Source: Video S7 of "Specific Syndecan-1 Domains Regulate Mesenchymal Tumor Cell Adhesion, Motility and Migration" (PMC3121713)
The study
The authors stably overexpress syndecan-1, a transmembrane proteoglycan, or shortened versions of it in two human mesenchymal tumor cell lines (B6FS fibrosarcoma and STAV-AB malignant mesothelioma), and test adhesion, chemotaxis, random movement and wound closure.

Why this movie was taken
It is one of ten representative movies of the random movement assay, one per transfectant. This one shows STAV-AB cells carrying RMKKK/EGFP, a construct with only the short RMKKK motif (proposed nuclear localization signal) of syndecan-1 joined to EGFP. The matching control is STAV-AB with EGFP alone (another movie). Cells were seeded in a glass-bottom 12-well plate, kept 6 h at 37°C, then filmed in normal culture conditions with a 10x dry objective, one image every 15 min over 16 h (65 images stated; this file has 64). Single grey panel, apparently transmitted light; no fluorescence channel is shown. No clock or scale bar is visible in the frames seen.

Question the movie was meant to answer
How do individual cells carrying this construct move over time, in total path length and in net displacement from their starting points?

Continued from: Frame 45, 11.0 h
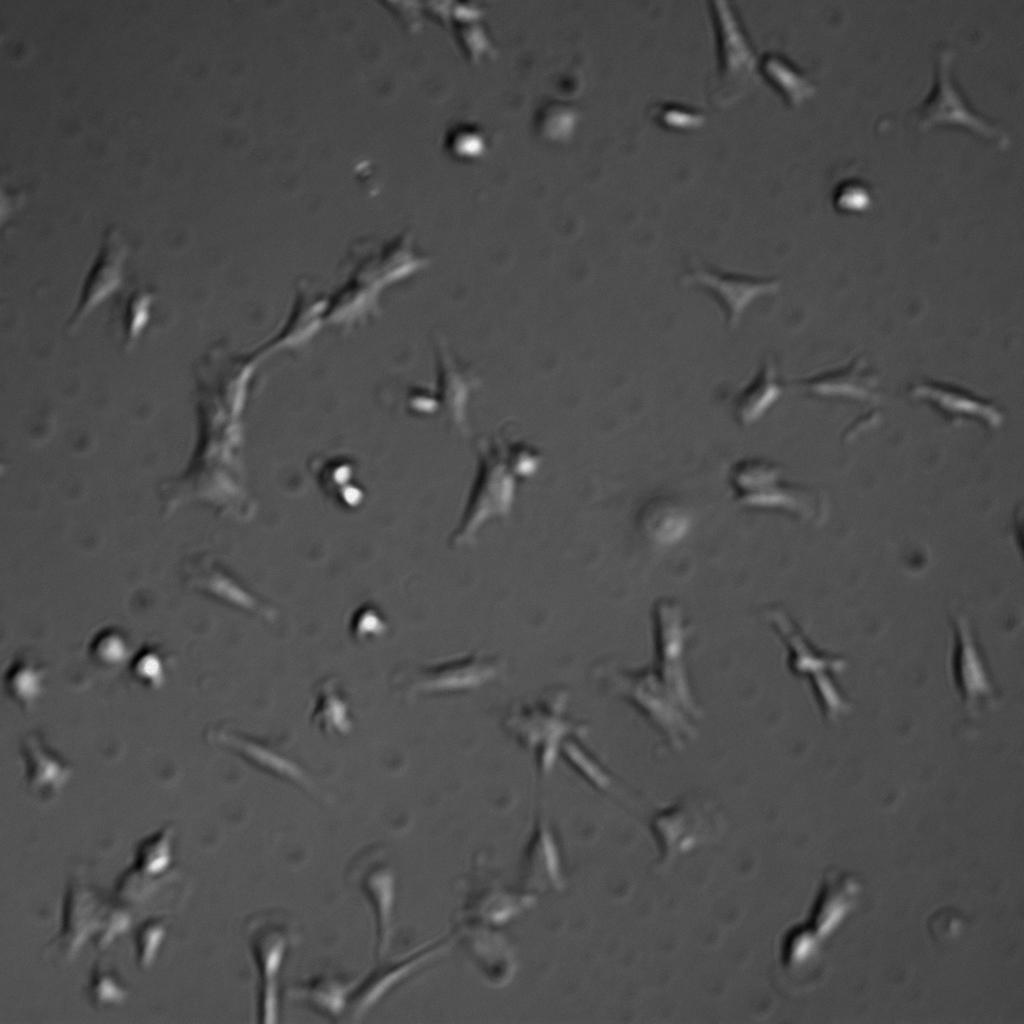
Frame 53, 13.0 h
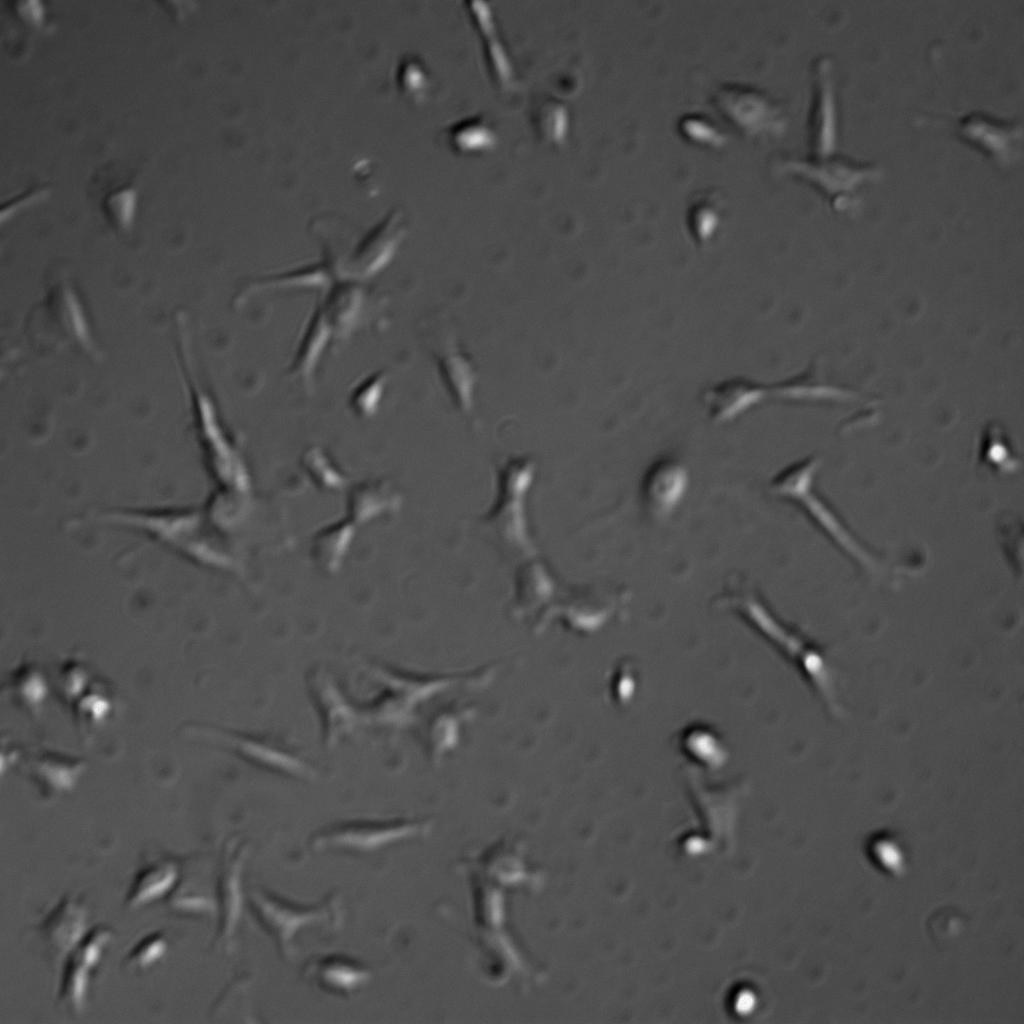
The cells are cycling through contact, traction and recoil, so many change partners without travelling far. The link between the two halves of the large clump failed between 11.2 and 11.8 h. The upper cells drew together, then sent arms outward, while the lower ones stretched in opposing directions, probably each pulling on its own adhesions. The lower star's tethers also gave way one by one, the last long process persisting to 12.2 h and gone by 12.5 h.

The refractile doublet below the large clump flattened from 11.5 h, and by 13.0 h three separate bodies lay where two cells had touched earlier, which supports division of one of them and daughter re-adhesion. On the right, a spindle rounded up by 11.8 h and was two-lobed by 12.2 h; the doublet then shifted about three cell widths by 12.5 h and lodged against the tip of a neighbouring spindle by 12.8 h, probably dividing while weakly attached. It moved toward the same side as the early floating pairs, although the field no longer drifts.

The cell balled up at 11.0 h re-spread, briefly rounded again, then joined a neighbour without dividing, so recoil now fits better than mitosis. The domed cell regained a sharp, oval outline by 13.0 h, suggesting it has resettled and is probably viable.

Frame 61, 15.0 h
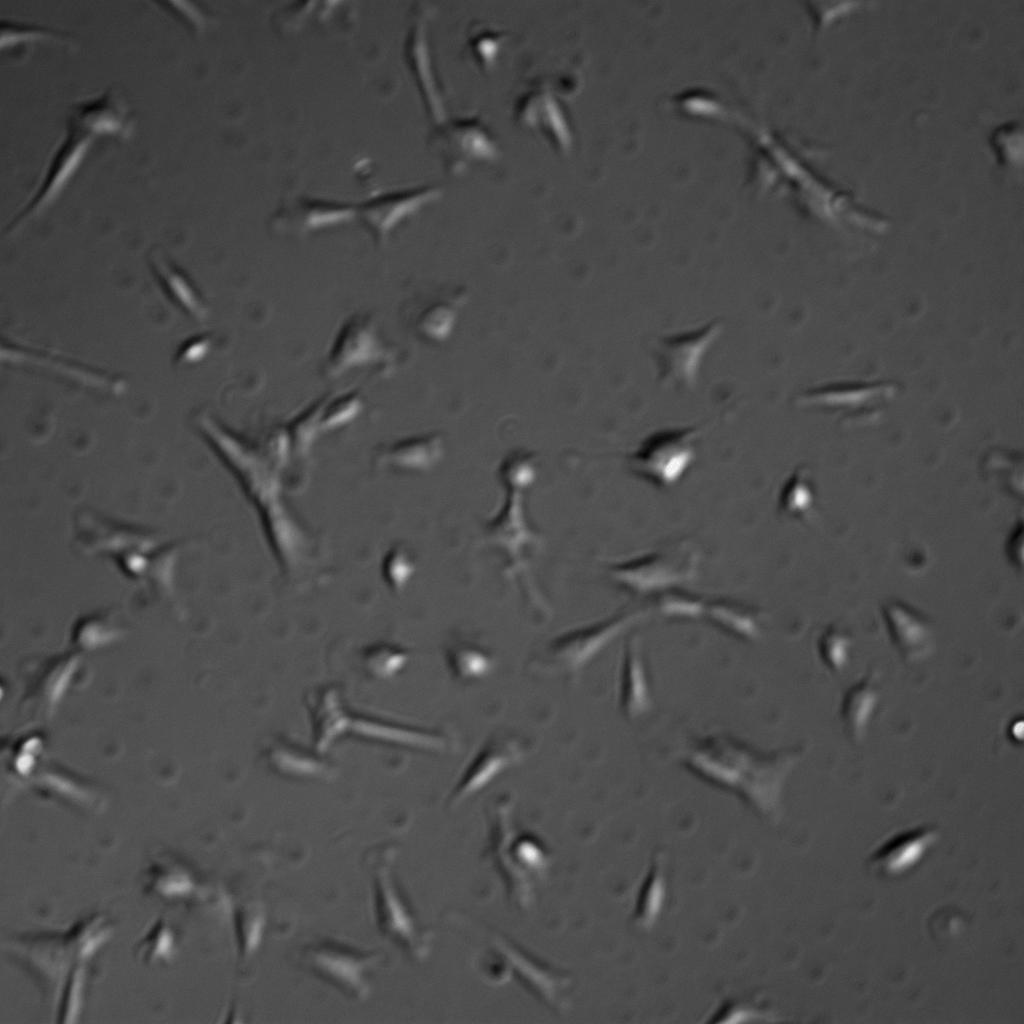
The cells keep swapping partners through release and re-attachment, but steady solitary crawling also occurs. A spindle in the lower middle advanced about one body length over two hours while fixed specks stayed put. The large clump's halves rejoined by 14.0 h after some upper cells moved off, so breaking the link did not commit them to separate paths.

One member of the lower half lost its long arm by 13.2 h, became a sphere outside the group, was multi-lobed by 14.0 h and was spreading again by 14.8 h beside a bright body. Division is likely, though the uneven lobes could include blebs or an overlying cell. In the lower middle, another spindle rounded by 14.0 h against a spread partner and was two clear spheres by 14.2 h, again consistent with division; by 15.0 h one bright body remains beside flattened cell material.

Just below centre, two cells joined end to end parted between 14.8 and 15.0 h and both balled up, consistent with contractile recoil. The domed cell extended a long process by 14.8 h, then contracted into a refractile body, strongly supporting viability. Several other rounded cells spread into spindles, so rounding here is often reversible.

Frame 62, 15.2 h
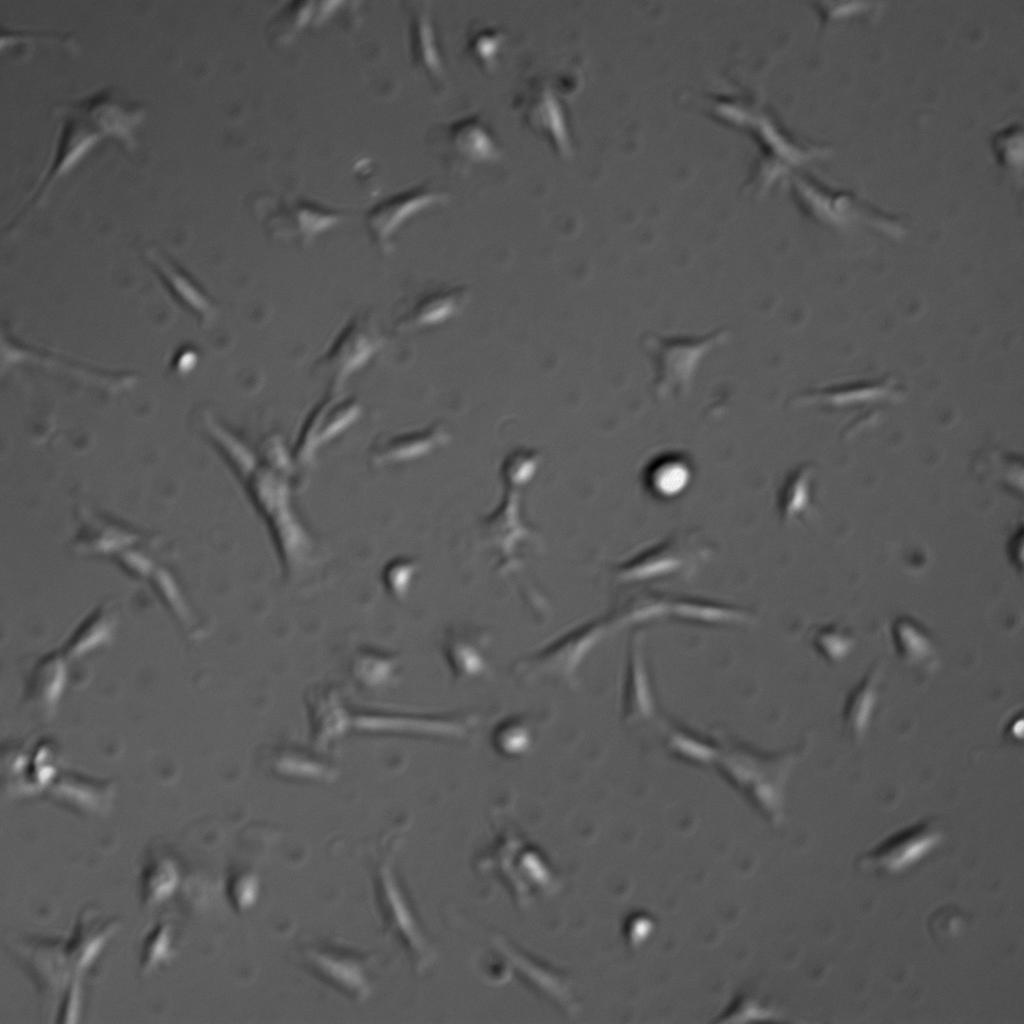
Some cells are losing grip at one end while others regain shape, so cortical contraction and renewed protrusion are acting side by side across the population. Within 15 minutes, two lower spindles became compact, refractile bodies, one near its upper end and one near its lower, as expected if the cortex gathers the body toward the end that still holds. Such recoil shifts the cell's centre without crawling and would register as a step in its track. In the same interval, several short cells left of centre and above it lengthened, and the bright body at the far left gave way to spread cells.

The refractile body right of centre, apparently the domed cell, lost its thin process and became a smooth, very bright sphere. Mitotic rounding is plausible, but without visible cleavage so is simple detachment.

Of the two cells that balled up after parting just below centre, the left has flattened again, supporting recoil over mitosis there. Contacts also continue to turn over: an upper pair separated and its left partner shortened, while a lower-right spindle and the neighbouring group extended toward each other until they nearly or just touched.

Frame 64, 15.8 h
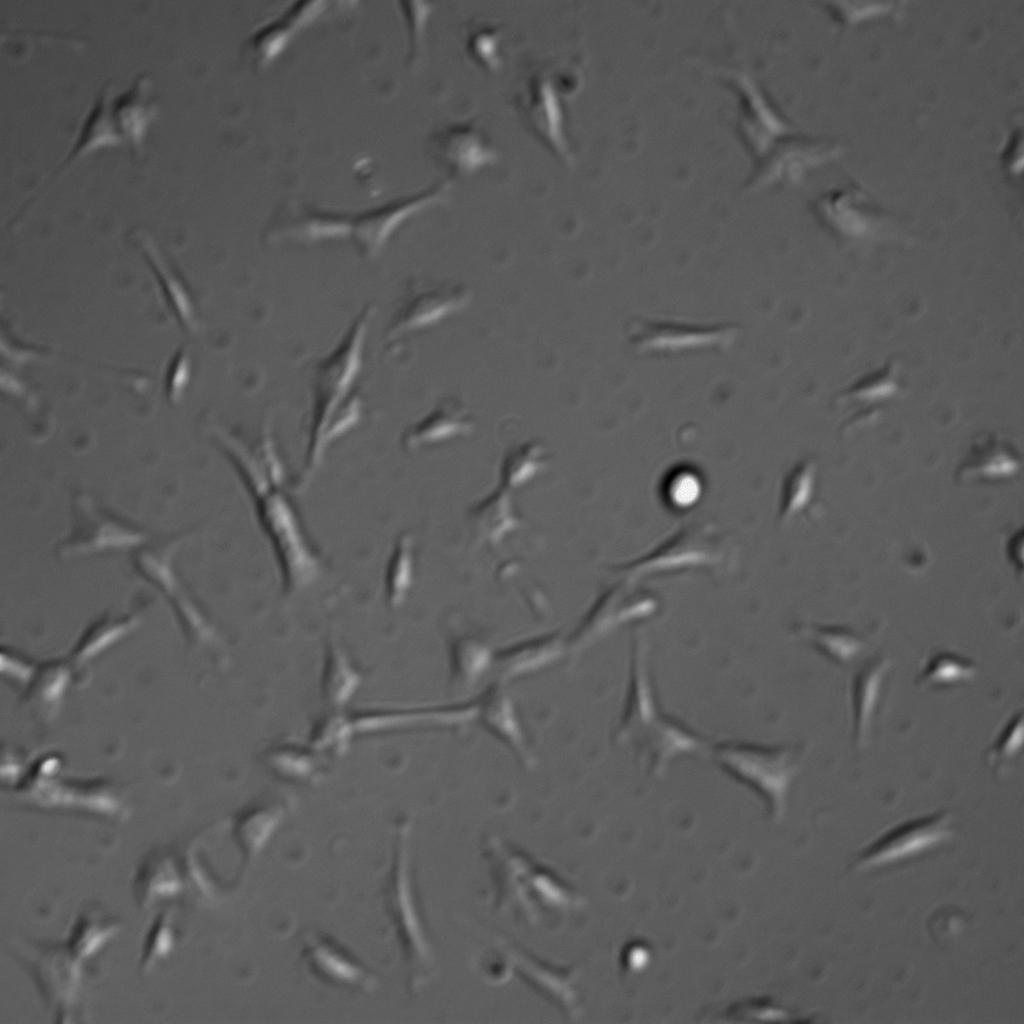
The cells are re-extending after recoil, as several compact bodies have drawn out again, including the left cell of the pair that parted just below centre. A spindle left of centre balled up by 15.5 h and was elongated again by 15.8 h, too quick a reversal for division and best explained by recoil followed by renewed protrusion from adhesions it probably kept.

Re-spreading also rebuilds contacts. A rounded lower-central cell spread from 15.5 h and met the tip of its stretched neighbour, while the cell above touched a bowed pair whose far process retracted. Together they now form a loose chain. The upper pair has rejoined, whereas the upper-right group has parted.

A triangular cell right of centre lost its downward arm and became bipolar with little net travel. The bright sphere stays uncleaved and has shifted slightly against fixed specks, suggesting weak attachment without excluding mitosis.

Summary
These STAV-AB cells move by coupling protrusion, adhesion and contraction, and much of their displacement comes when a rear or a contact gives way. At 0 h most were compact and many had short fringes; by 4.5 h some had polarized, often protruding without moving their bodies far. From about 6 h, touching cells pulled against one another: groups stretched, parted and recoiled (6.5–9.2 h), then opened and regrouped (11–14 h). Loss of grip at one end probably let actomyosin gather the cell toward the other, and many rounded cells later re-spread. Division-like sequences, with a sphere becoming two-lobed, recur through the movie (by 1.8, 3.2, 3.8, 7.2, 11.0, 12.2 and 14.2 h). Several rounded cells or probable daughter pairs were displaced by two to eight cell widths, all toward the same side of the dish (2.5–4.5 and 12.5 h), which suggests passive carriage while weakly attached. Solitary crawling also occurred, as in one spindle between 13 and 15 h. By 15.8 h elongated cells were about twice as common as at the start, many joined in pairs or loose chains, so the population had become more spread and polarized, though crawling cells showed no shared direction.

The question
The movie answers it partly. Cells carrying RMKKK/EGFP move actively in varied directions, but shape cycling and recoil often yield little net displacement. For cells that could be followed automatically because they stayed separate, net displacement over three hours was roughly a third of path length. That is a rough figure: changing outlines inflate path, and fast or merging cells drop out. Recoil between 9.0 and 9.2 h shows inefficient motion; the spindle that advanced about one body length from 13 to 15 h shows more persistent travel. There is no scale bar. Field drift, mostly between 1.2 and 4.2 h, amounted to about two compact-cell widths and must be subtracted, and floating or division jumps excluded. RMKKK/EGFP collects in the nucleus of many transfected mesenchymal tumour cells, including STAV-AB, whereas EGFP alone does not (PMC2750749), but the fusion protein is unseen here. Without tracks matched to the EGFP-only control, no effect can be assigned to RMKKK.

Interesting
First, the population shifts from compact, fringed cells at 0 h toward spindles at 15.8 h; objects more than twice as long as wide rise from about 16% to 35%. A comparable rise occurs in at least two of four other movies of the study, one of which stayed in focus, so neither RMKKK nor the loss of focus here is needed to explain it. I could not tell which movie is the EGFP control. Slow adhesion maturation or deposited matrix could be the cause. Measure cell shape and speed together against EGFP controls, on fresh and cell-conditioned matrix, with paxillin and fibronectin staining.

Second, touching cells stretch, then recoil when links fail (9.0–9.2 h), yet form a chain by 15.8 h. Mechanical coupling could alter tracks meant to describe individual cells. I am fairly confident of the recoil, less so of true junctions. Use traction microscopy, N-cadherin imaging, mild myosin inhibition and lower seeding density.

Third, the domed cell spreads and rounds more than once, ending as an uncleaved sphere (15.2–15.8 h). Its attachment may be unstable, or it may have finally entered mitosis. The cycling is well supported, its identity through contacts slightly less so, and mitosis uncertain. Image labelled histone and focal adhesions for longer, with a viability dye.

